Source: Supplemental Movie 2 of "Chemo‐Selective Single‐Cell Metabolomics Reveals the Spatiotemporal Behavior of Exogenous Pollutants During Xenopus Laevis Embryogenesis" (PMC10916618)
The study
The authors sample small amounts of content from single Xenopus laevis oocytes and from the anterior or posterior part of living tailbud-stage embryos, using a glass micropipette lined with boronic acid, which binds cis-diol metabolites. The captured molecules are then identified by mass spectrometry.

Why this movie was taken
Movies 1 and 2 record sampling at chosen places in embryos on the home-built platform. The embryo is dejellied; no genetic modification or fluorescent marker is described. A pipette with a tip about 20 µm wide, preloaded with buffer, is moved by a three-axis manual micromanipulator; the protocol calls for 15 s of insertion. The view is a single panel in ordinary colour, apparently from the platform's handheld camera. Which part of the embryo is sampled here is not stated; the orange areas and bright spots are not explained. No clock, frame interval or scale bar is given.

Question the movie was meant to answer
Can the pipette be directed to a chosen part of a living embryo, and how does the embryo look during and after sampling?

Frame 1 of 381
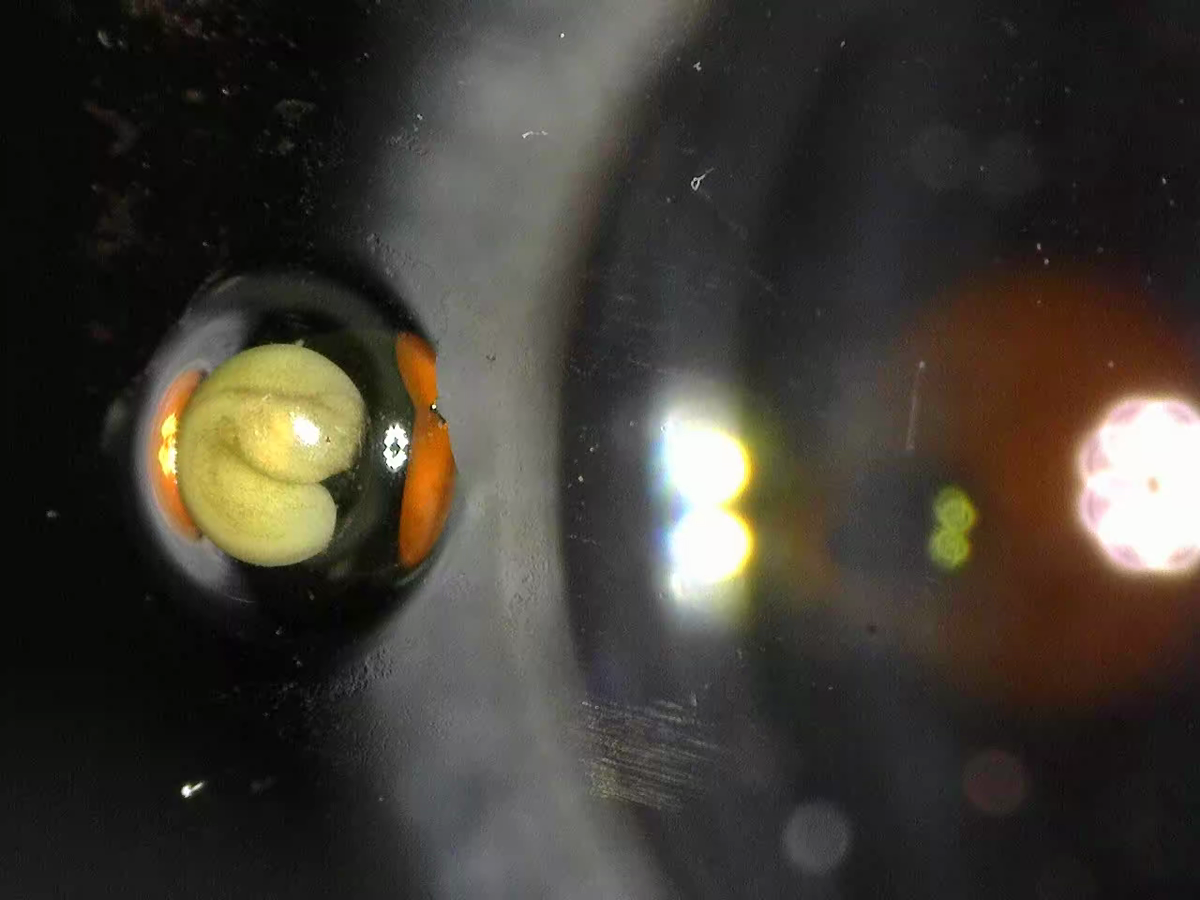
The system is a living *Xenopus laevis* embryo, apparently at the tailbud stage, when the neural tube has closed and the body is lengthening along its head-to-tail axis. Its cells still live on the yolk platelets inherited from the egg, so each region runs its own metabolism on a shared maternal supply while head, trunk and tail tissues take on different fates. A thin epidermis seals these tissues from the surrounding water. The pipette must cross that barrier to reach cell contents and fluid, and its boronic acid lining then retains cis-diol metabolites such as ribonucleosides and some sugars. A tip about 20 µm wide is similar in scale to one embryonic cell, so the wound should be small, and amphibian embryonic epidermis is known to close small wounds quickly.

Here the embryo lies in what is probably a small drop of medium, bent so that its two ends nearly meet across a deep cleft. A faint, thin arc bridges the mouth of the cleft just outside the skin. It is probably the vitelline envelope, which dejellying alone does not remove, although an edge of the drop could look similar. An elongating embryo confined inside that envelope would have to curl in this way. The surface is smooth and opaque with yolk, with little dark melanin and no leaking material, so the epidermis looks intact. No pipette is visibly inserted, and I cannot yet tell head from tail with confidence.

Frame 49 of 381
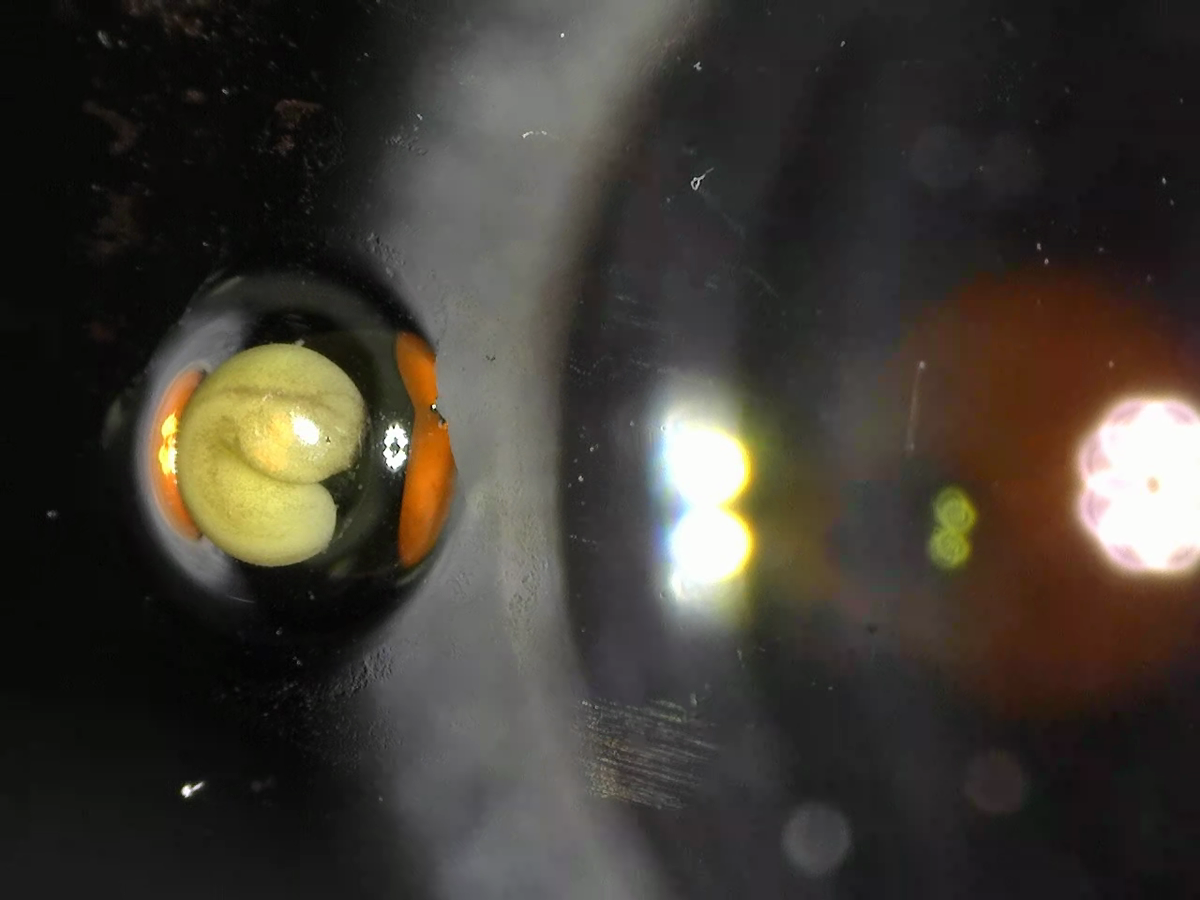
The embryo holds still over this interval, keeping its curl, the depth of its cleft and its smooth, unbroken surface, with no pipette visibly in the tissue. This stretch therefore serves as the undisturbed baseline for judging any later wound, leak or contraction.

The stillness says little about its stage. In other *Xenopus* work, multiciliated cells in the tailbud epidermis drive water along the skin and can slowly turn the embryo, and the trunk muscles later begin to twitch. Neither kind of motion appears here. The embryo may be too young, the probable envelope or the drop may hold it, or the interval, of unknown length, may be too short. Elongation takes hours, so no change in body shape would be expected if this is a brief recording.

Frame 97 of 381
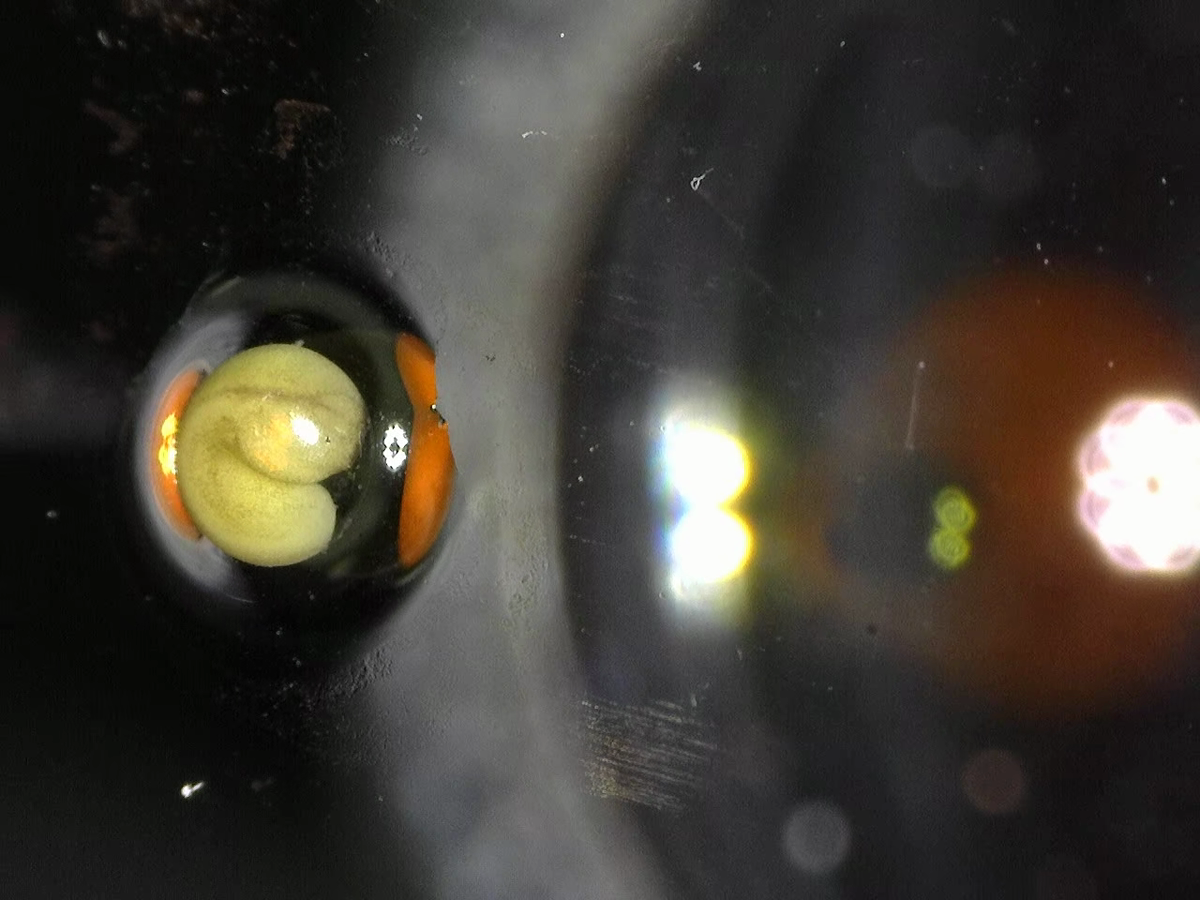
The embryo is still undisturbed: its curl, cleft and smooth skin match the earlier baseline, with no dent, leak or contraction, so the epidermis is probably still sealing the tissues from the medium. What has changed lies outside it. A faint, blurred band gradually appears beyond the drop, facing the outer curve of the bent body, opposite the cleft. The band is broad and has no sharp tip, so it is more likely a reflection, shadow or out-of-focus view of the approaching equipment than the fine sampling tip itself.

Nothing touches the embryo yet, so the stillness cannot tell us how it tolerates puncture. It also says nothing about touch sensitivity. In other *Xenopus* work, tailbud embryos begin to bend when their skin is touched, once sensory neurons connect to the spinal cord and trunk muscle. Contact would provide that test, if this embryo is old enough.

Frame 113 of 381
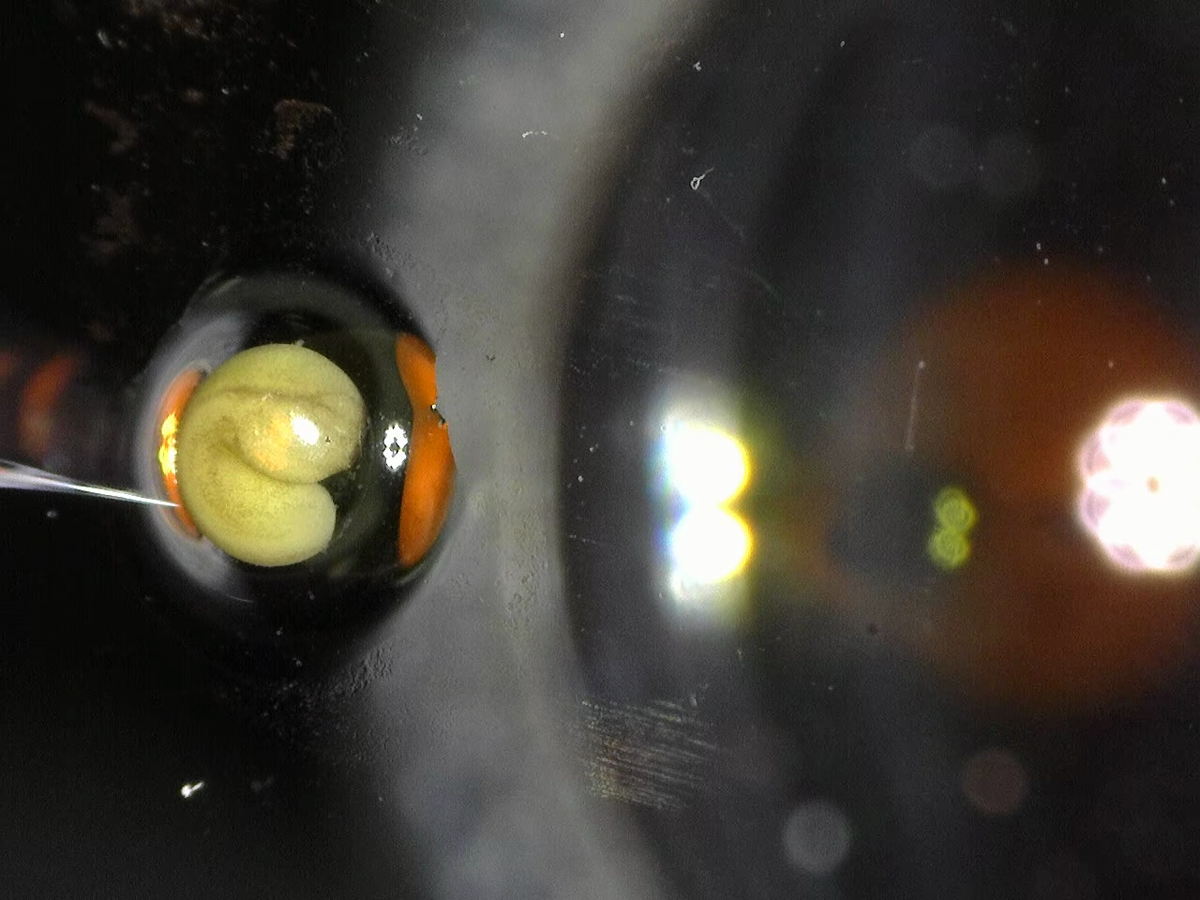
The embryo's epidermis is about to be tested mechanically, but it still shows no response. The pipette enters as a sharp needle, advances steadily toward the outer curve of the body and now overlaps the drop's edge, its tip at or just short of the skin, on the side nearer the smooth lobe without the ridge. The skin there shows no dent or leak, and the body does not shift or bend. Contact is therefore unconfirmed, since this single view hides depth, and the stillness does not yet show tolerance or lack of touch sensitivity.

If the thin arc over the cleft is a vitelline envelope, the tip must first push through that tough sheet. Entry would then have to breach a two-layered epidermis, whose outer cells in *Xenopus* are sealed by tight junctions. Beneath it, the tip could meet mesoderm or yolk-rich endoderm depending on site and depth, so position would probably shape which metabolites are captured.

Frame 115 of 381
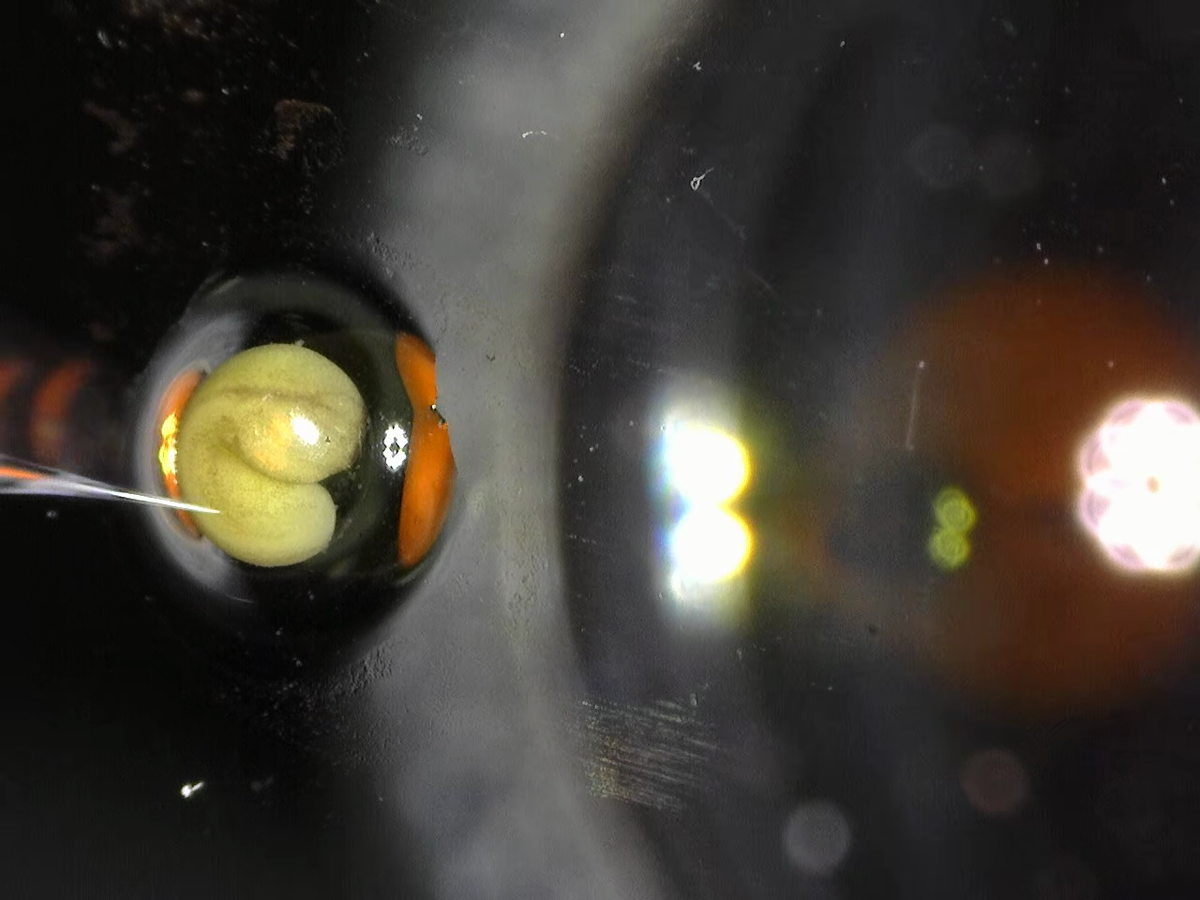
The embryo's epidermis probably has not yet been breached, although the pipette now reaches well inside the body outline, over the flank of the smooth lobe. Yolk platelets scatter light and make these tissues opaque, so a needle driven through the edge should disappear beneath the skin. Instead, its bright shaft stays visible to a sharp end, which suggests it lies over the camera-facing surface, with at most the very tip embedded. The edge contact considered possible in the last note now looks unlikely, since the shaft crossed that margin without denting it.

The embryo neither shifts nor bends, and the skin shows no pucker or leak. A soft embryo pressed sideways by a needle would be expected to indent or roll, so little force is probably reaching it. A clean, shallow puncture could look much the same, so the stillness still does not test touch sensitivity. The pipette can evidently be steered to a chosen flank, but whether it is head or tail remains unclear.

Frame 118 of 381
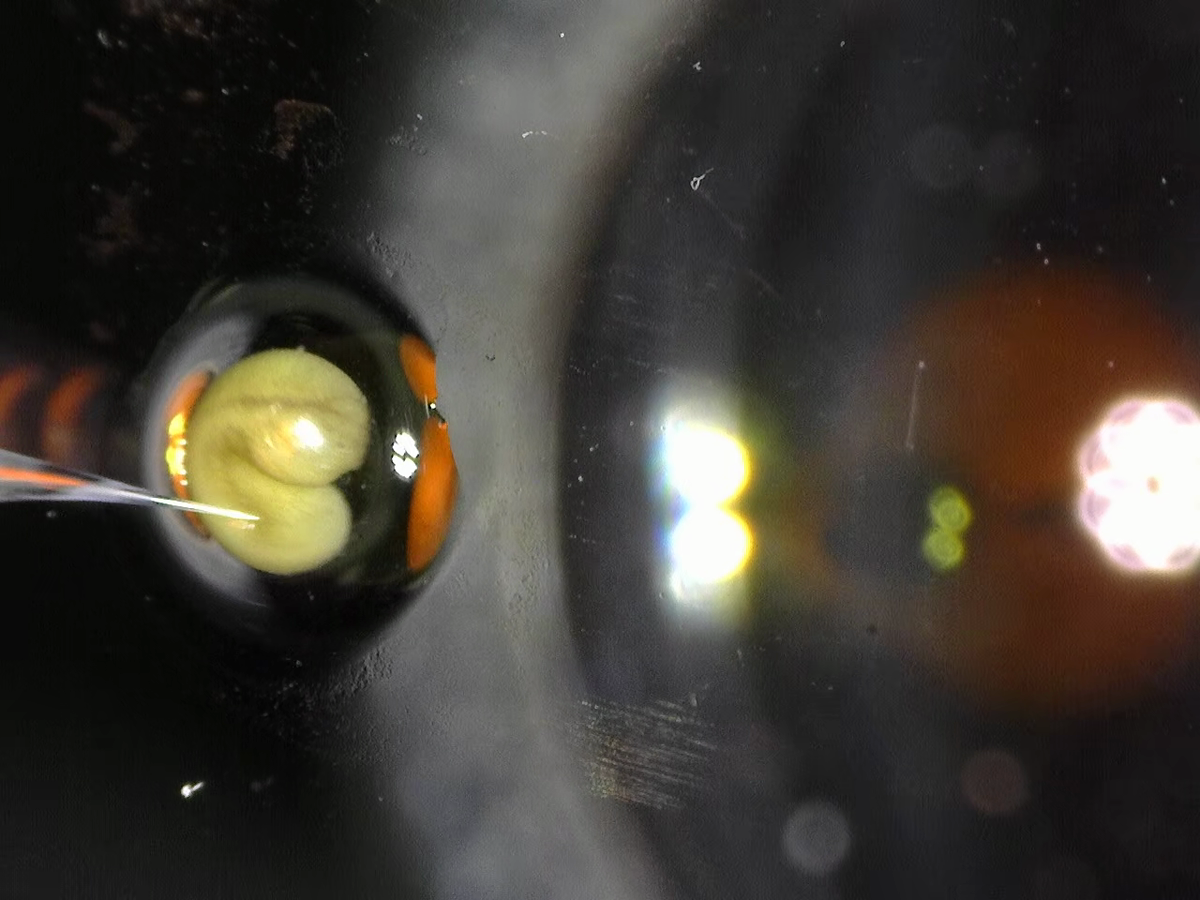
The embryo is now being pushed. As the pipette advances, the body slides about 5–7% of its width in the same direction, away from the needle, and the liquid around it shifts too while the surroundings stay fixed. The smooth lobe moves slightly more than the ridged one, as expected if it takes the load first. The curl and cleft hold their shape and the movement starts with the needle's advance, so this is passive displacement rather than a muscle twitch.

The tip travels about three to four times as far as the body, so it is also sliding over, denting or entering the smooth lobe. The skin just ahead of the tip darkens, which probably marks the start of a dent. The shaft stays visible to its end, and a new glint appears beside it, perhaps from tilted skin, a stretched envelope or a water film deformed around the glass. Contact is therefore likely, but puncture remains unproven. The yielding fits a soft embryo loosely held in liquid: epidermal tension can carry a load until the tip pierces, and the whole body moves first. No leak is visible.

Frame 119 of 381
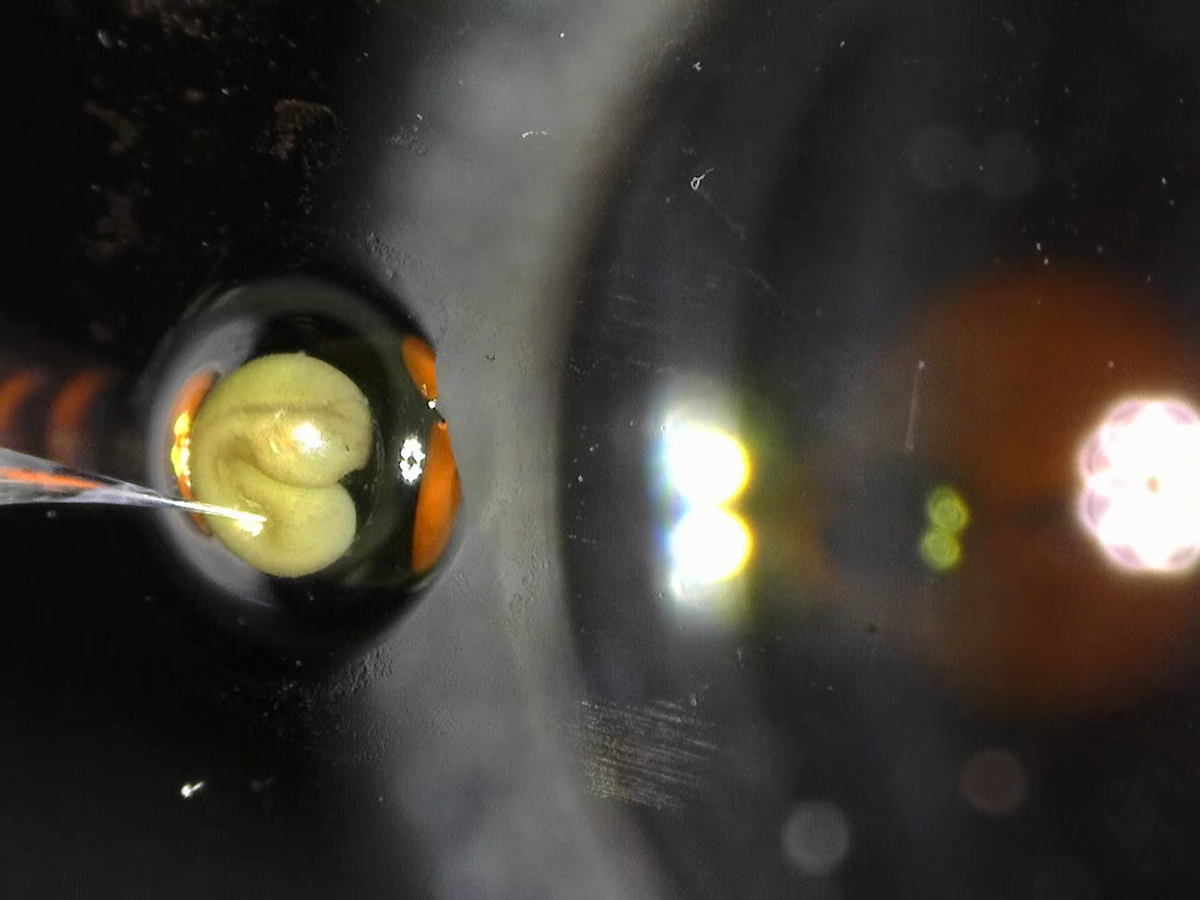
The embryo's skin now appears to be yielding locally as well as being pushed. The pipette tip advances a little further over the smooth lobe, and the glint beside it spreads into a broad bright patch with a shaded hollow just ahead of the tip. This pattern suggests that the epidermis is being tilted into a dimple, although a water film bending around the glass could add to the glint.

The whole body again slides slightly away from the needle, by somewhat less than the tip travels, so the remaining motion is probably taken up by indentation or sliding. The curl and cleft keep their shape, so there is no sign of a muscle response.

Underneath, the tight-junction-linked outer cells are probably stretching as a sheet over soft, yolk-filled tissue, spreading the load until the tip breaks through. The shaft is still visible to its end, the body has not sprung back and no yolk escapes, so penetration remains unproven.

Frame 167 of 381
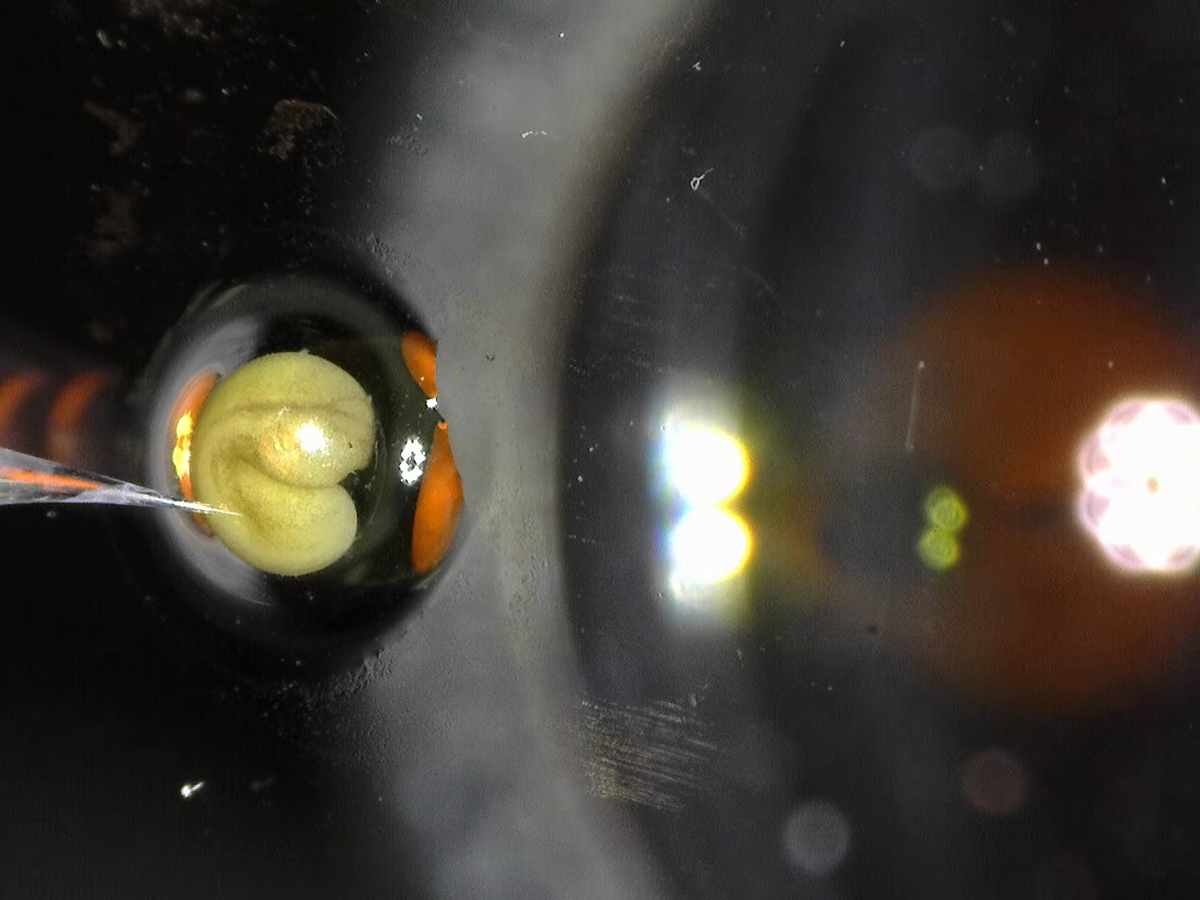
The embryo's skin has partly relaxed around the stationary pipette, but it stays dented, so the tip may now be inside the smooth lobe without the tissue having fully sprung back. The needle's outer shaft holds its place, yet its visible end over the body shortens by more than a third. The glint beside it fades almost completely. The shaded hollow ahead of the tip first deepens a little and then lightens, keeping well over half of its greatest shading at the end of this interval. Glass disappearing under yolk-opaque tissue fits a tip that has pierced the skin, or the envelope and then the skin, with the lip of the dimple rising around it. Tissue or envelope could also fold up around the glass without a clean puncture, and draining of a water film could account for much of the lost glint.

The body keeps its curl and shifts only very slightly, with no bending or visible yolk leak. The persistent hollow means that the needle is still loading the tissue, during what is probably the planned insertion period. If the tip is inside, cell contents and interstitial fluid could now be reaching the boronic acid lining, though no uptake can be seen. The shaft may also be plugging its own wound, so sealing can be judged only after withdrawal.

